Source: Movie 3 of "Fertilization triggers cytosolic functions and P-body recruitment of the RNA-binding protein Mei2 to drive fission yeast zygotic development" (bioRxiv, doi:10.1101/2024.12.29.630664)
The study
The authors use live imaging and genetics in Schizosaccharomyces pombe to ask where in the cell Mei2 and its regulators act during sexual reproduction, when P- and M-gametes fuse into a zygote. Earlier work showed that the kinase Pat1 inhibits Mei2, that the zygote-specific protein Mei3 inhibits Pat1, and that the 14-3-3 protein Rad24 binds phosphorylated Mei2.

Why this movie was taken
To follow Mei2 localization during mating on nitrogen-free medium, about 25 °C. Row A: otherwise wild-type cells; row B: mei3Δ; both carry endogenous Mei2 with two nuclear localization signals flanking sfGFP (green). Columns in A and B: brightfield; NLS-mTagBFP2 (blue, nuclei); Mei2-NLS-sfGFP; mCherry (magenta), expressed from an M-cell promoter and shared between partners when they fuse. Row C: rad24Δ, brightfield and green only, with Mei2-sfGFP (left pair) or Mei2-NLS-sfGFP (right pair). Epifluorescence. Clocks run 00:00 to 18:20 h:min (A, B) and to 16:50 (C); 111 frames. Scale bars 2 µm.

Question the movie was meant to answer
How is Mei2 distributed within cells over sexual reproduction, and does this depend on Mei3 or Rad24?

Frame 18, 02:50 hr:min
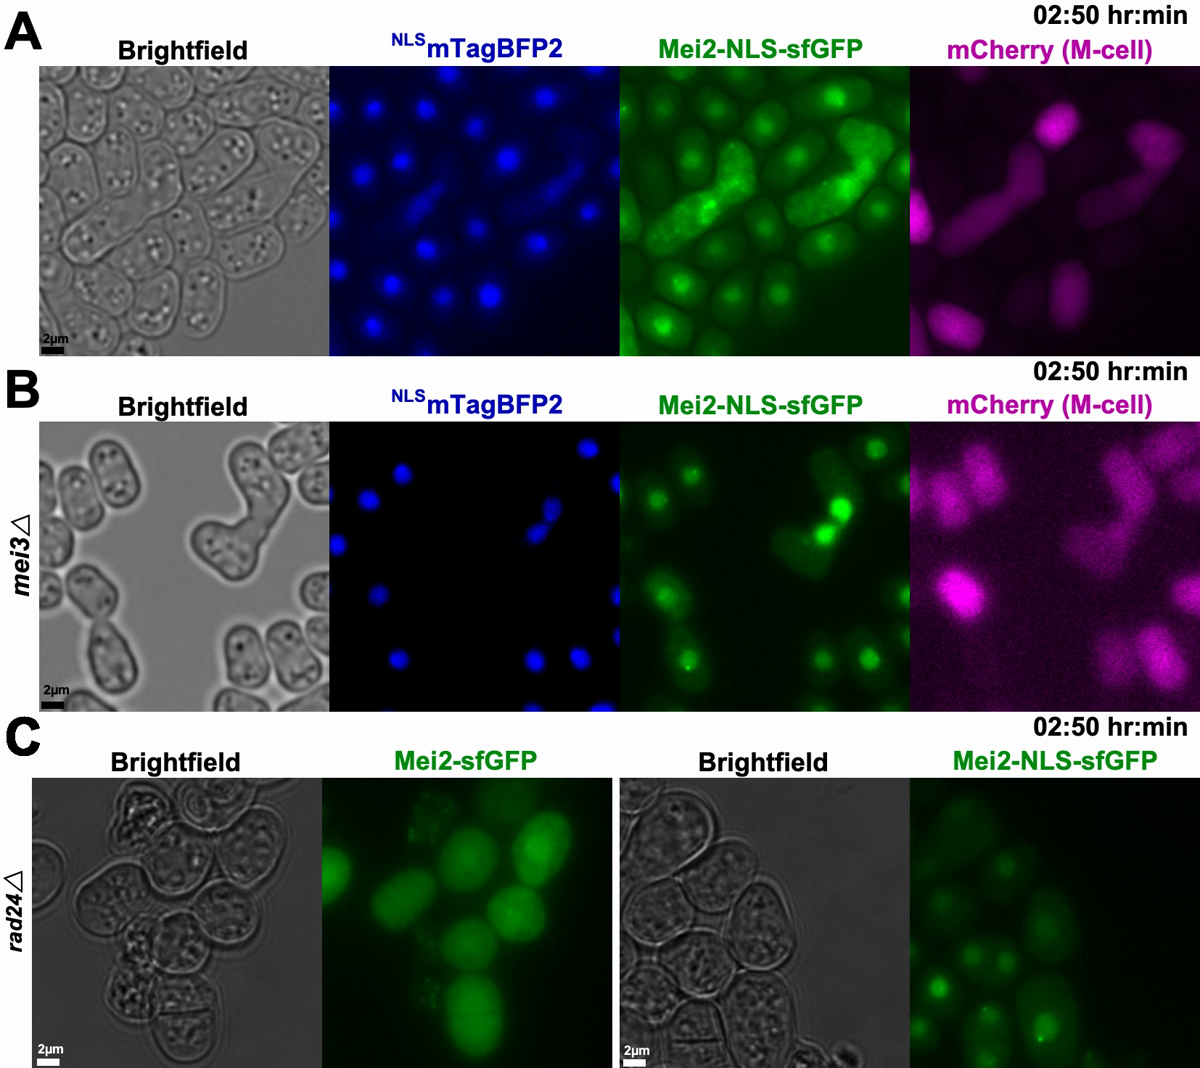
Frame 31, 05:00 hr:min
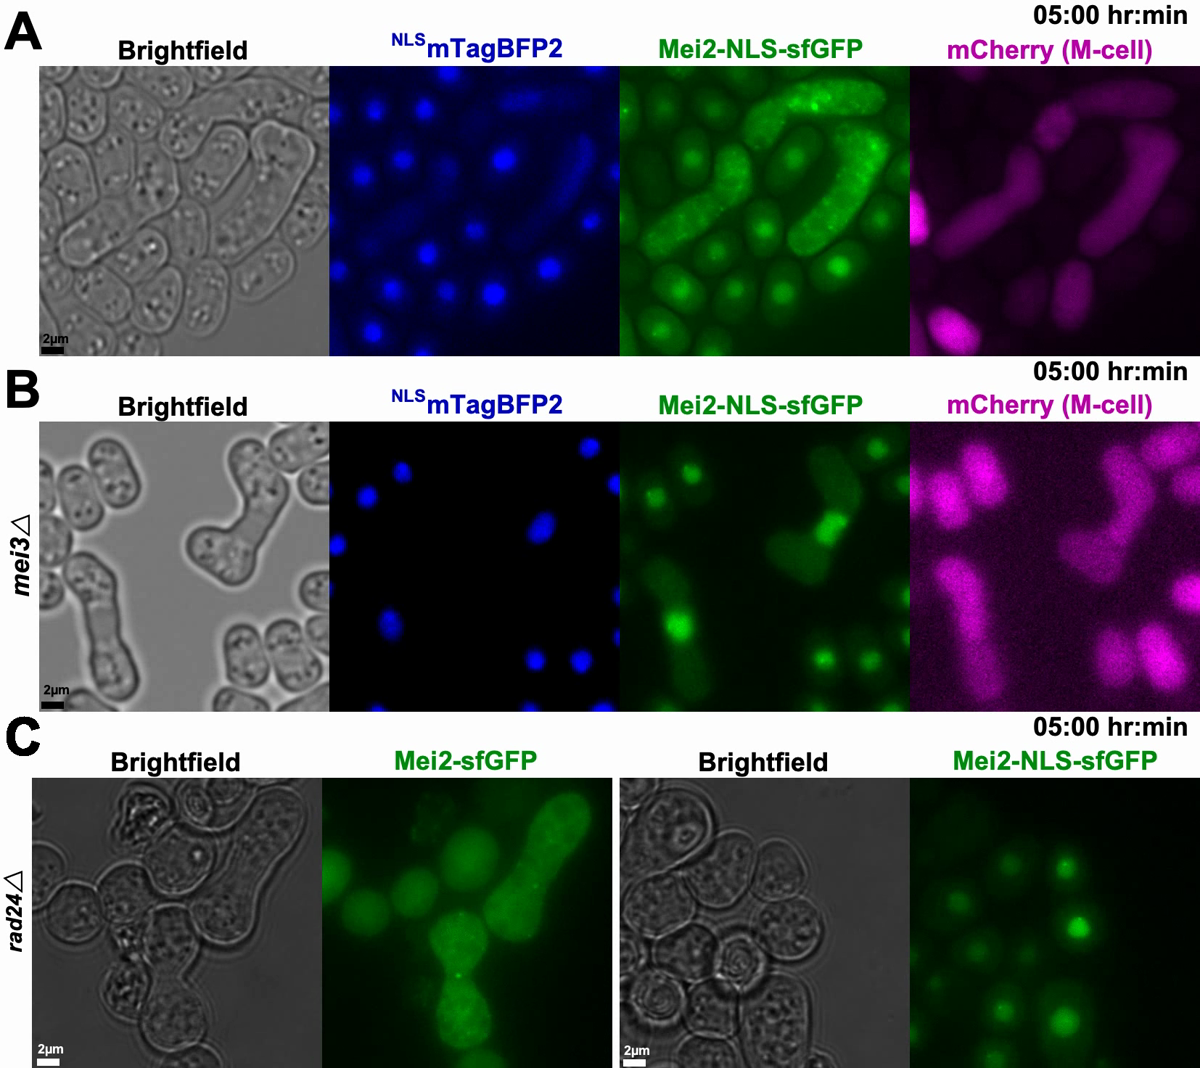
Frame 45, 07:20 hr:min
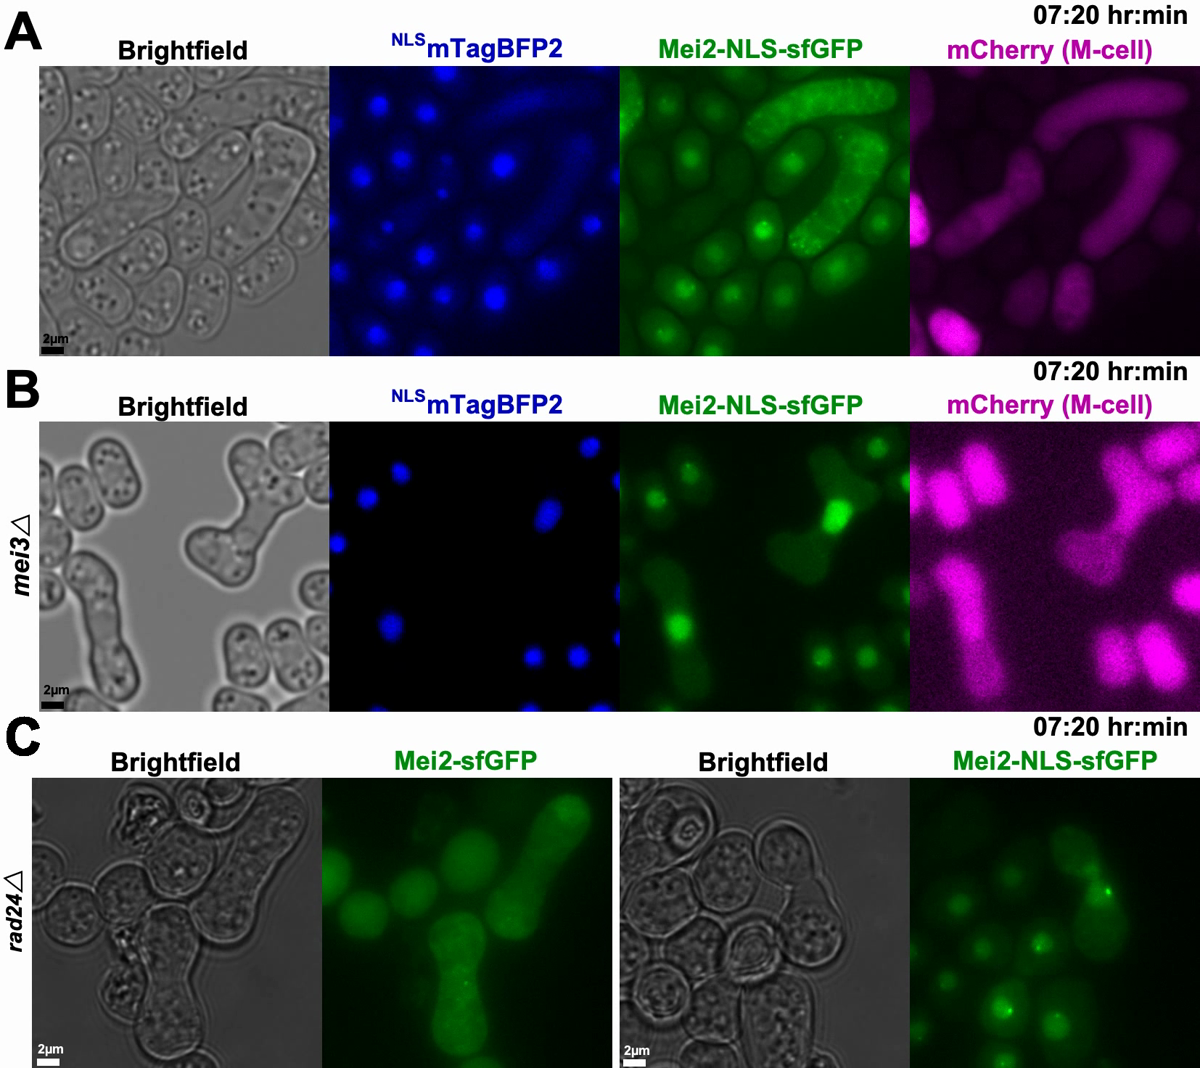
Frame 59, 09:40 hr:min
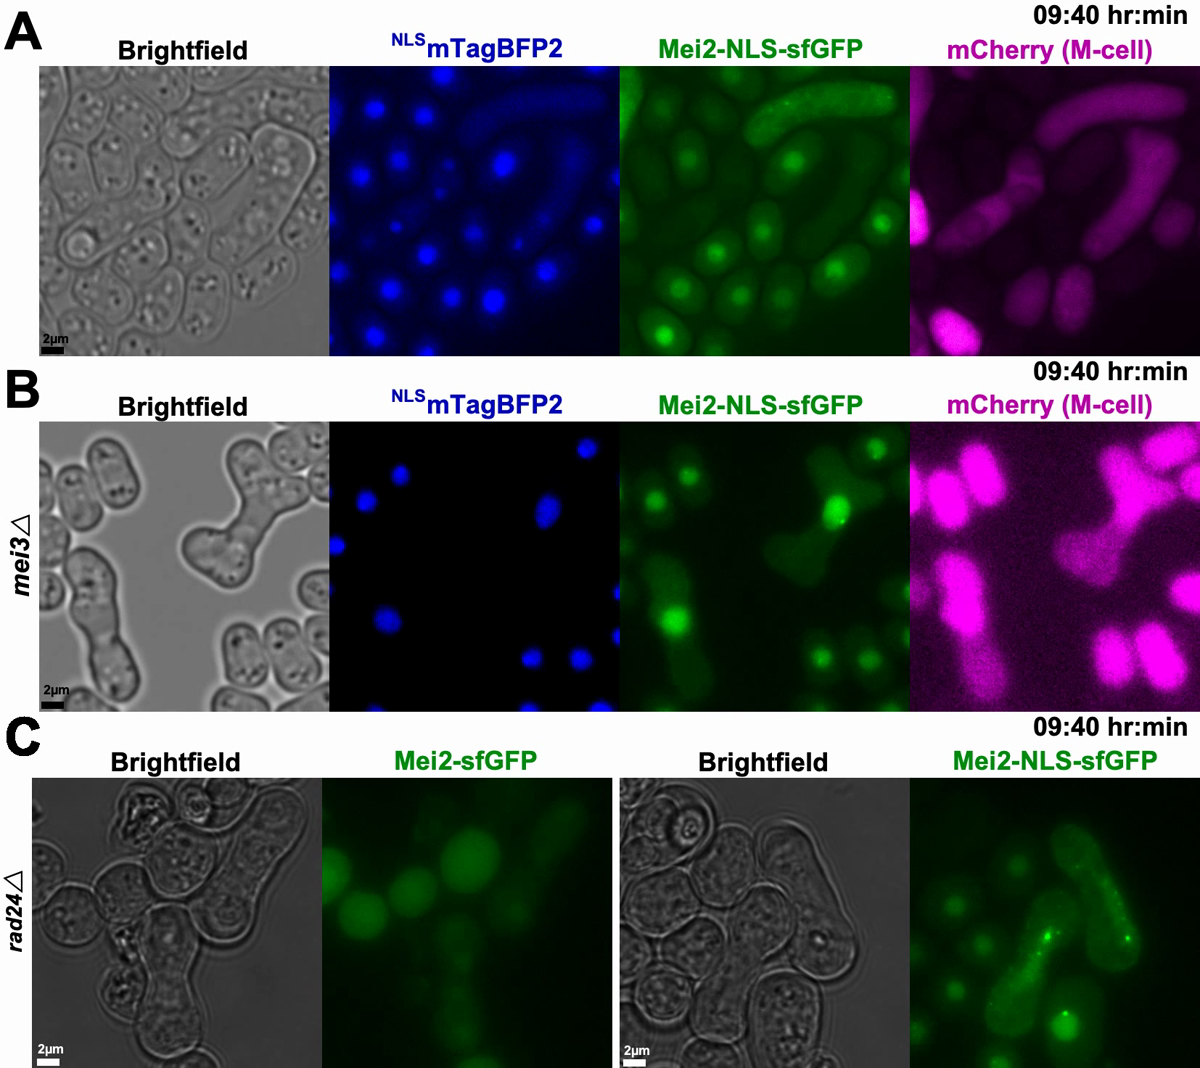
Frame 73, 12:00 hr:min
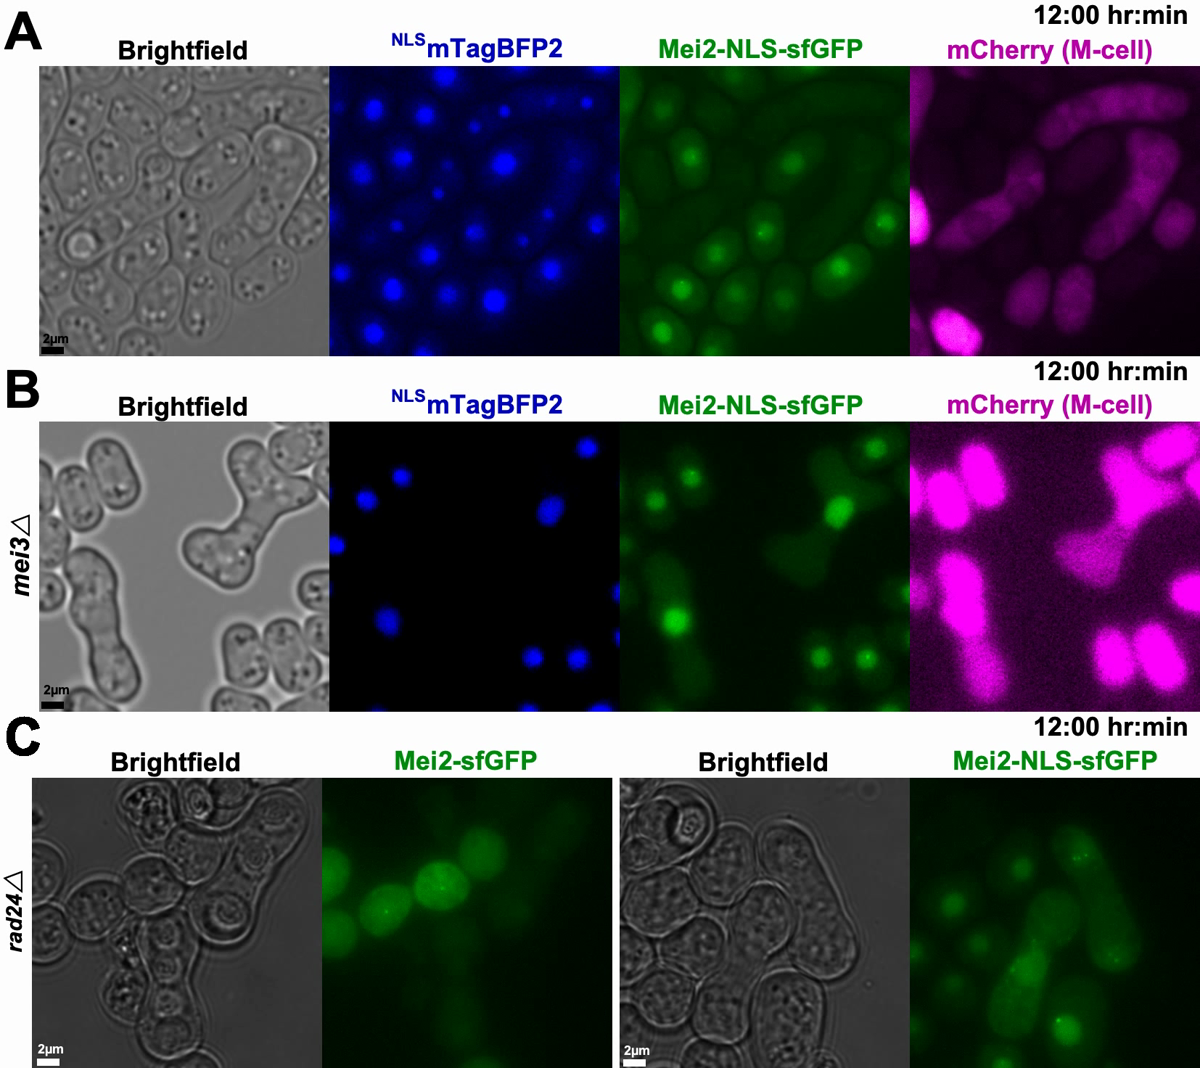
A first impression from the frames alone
Mei3Δ zygotes stay chemically divided for hours, with a step in soluble mCherry at the nucleus in the neck. Seen: mCherry crosses at about 02:30 in the first pair and 03:30 in the second. It then rises more in the M-derived lobe than in the P-derived lobe, with a step beside the nucleus that is still visible after 09:00. Both zygotes show it. Established: free mCherry should even out through open cytoplasm within seconds to minutes. Inference: an undivided nucleus nearly fills the neck and slows exchange, so the two parental halves can keep different protein contents after fertilization. Wild-type nuclei move along the cell in prophase, which may help mix zygotic cytoplasm. Lobe thickness, focus or a fusion pore that never fully widened could contribute, and the M lobe later saturates.

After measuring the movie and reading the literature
Some arrested yeast zygotes stay unevenly mixed
After two yeast gametes fuse, a red marker made by one partner evened out within about an hour in 3 of 3 measured normal zygotes but stayed stronger on the donor side for hours in 6 of 10 measured zygotes that could not enter meiosis, including both in this movie; the cause was not tested.

When fission yeast gametes fuse, their cytoplasms should become one. Here a red protein made only in M cells dates that moment. In 2 of 2 mei3Δ zygotes of this movie it stays stronger on the M side, with a step at the nucleus in the neck. Why it does so was not tested: no photobleaching, z-stacks or membrane marker exist for these cells.

The M/P ratio falls abruptly at fusion and then stalls, at 1.75 and 1.79 in the first zygote 2.5 and nearly 5 h later, and at 1.93 and 1.74 in the second at 1.5 and almost 4 h. Green is equal between the lobes of the first zygote for 2.5 h, so depth does not explain the step then. Later green also becomes uneven; correcting for it leaves about 1.3-1.7 up to 4-5 h and little or nothing by frame 57, when M pixels also clip. The step follows the P-side edge of the nucleus. Three of three wild-type zygotes even out within an hour.

Across movies, 6 of 10 measured arrested zygotes with M-cell mCherry keep a clear excess: 3 of 5 mei3Δ and 3 of 5 Mei2-mutant zygotes. Four do not, two of them largely clipped and one ambiguous. This is therefore not a general property of arrest. In Movie 2, where the P cell carries mCherry, both mei3Δ zygotes keep it on the P side for over ten hours, as granules and judged by eye. Wild-type zygotes there disperse the same remainder.

The nucleus nearly fills the neck, but another mei3Δ zygote with the same fit mixed within 40 min. The 1.6-3.1 h half-time would need an almost sealed neck for free protein, while published FRAP in this paper shows nuclear exchange in seconds. A retained or slow fraction is my preferred reading at 40%, yet the M signal is smooth, and the intermediate nuclear level instead favours mobile protein on both sides. Neither mechanism is shown.

Figs 2 and S2 and the text passages read use mCherry only to date fertilization; Figs 1 and S1, which cover the Movie 1 experiment, were not opened. The nearest paper is Mcp5-dependent segregation of parental mitochondria, independent of nuclear oscillation, whose authors saw no barrier to other proteins. What is left as new is the uneven cytosolic marker in some arrested zygotes.

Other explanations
(1) Nuclear plug slowing free protein, the first reader's idea (25%). For: nucleus 1.73-2.09 µm in a neck of 2.18-2.45 µm, step follows its P edge, intermediate nuclear level. Against: Movie 1B L has the same fit (nucleus 1.73-1.95, neck 2.09-2.14 µm) and mixes within 40 min. A rough estimate (inference; D about 10 µm²/s, lobe 40 µm³, plug 2.5 µm) needs an open section near 10^-3 µm², almost sealed.
(2) Membrane or wall barrier, or incompletely opened neck (10%). For: sharp step, rounded bodies beside the nucleus in bright field. Against: no septum visible, P mCherry keeps rising, Z1 green equal at first, septation virtually absent in mei3Δ. No membrane marker.
(3) Ongoing synthesis delivered mainly to the M side (10%). For: total mCherry rises, nucleus shifts to M. Against: still needs slow diffusion; Movie 2C P-side excess.
(4) Thickness, focus, clipping as the whole story (5%). Against: Z1 frames 17-31. A real contributor after about frame 34 and possibly all of the Z2 excess by frame 57.
(5) Third M cell feeding Z1 (under 5%): asymmetry precedes the projection (about frame 38) and Z2 has none.
Remaining about 10%: none of these.

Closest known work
Nearest: PMC6829665 (passages read). Parental mitochondria stay segregated in S. pombe zygotes through Mcp5, independently of dynein nuclear oscillations, and the authors infer no barrier to mixing of other proteins. Same: one parent's contents stay at its pole. It also goes against stirring as a general cause, as oscillation did not matter there. Left as new: a nominally cytosolic marker staying uneven in some zygotes that do not enter meiosis.
PMC7815208 (passages read): mei3Δ and mei2Δ zygotes expand the neck, do not sporulate, regrow or refertilize. Same genotype; no mixing asymmetry in passages read. Its neck expansion in mutants speaks against a closed neck.
PMC13342872 (passages read): parental bias in Rec8 expression, with a cytosolic marker to time mixing; not failed mixing.
PMC6602339 (abstract only): checkpoint effectors confined to nuclei in S. cerevisiae zygotes; different.

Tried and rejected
Thickness as the whole cause: rejected for Z1 frames 17-31 only. M-specific cause: weakened by the P-side excess in Movie 2C, 2 zygotes by eye. Vacuolar trapping in the main movie: not supported (smooth M signal; vacuoles dark). Nucleus in equilibrium with only one side: neither fits (neck thickness uncorrected). Neck fit as predictor: fails in Movie 1B L. Not obtained: Movie 4 widths (scale bar not detected), Movie 2C ratio (no regions set), timing of equalisation against nuclear movement.

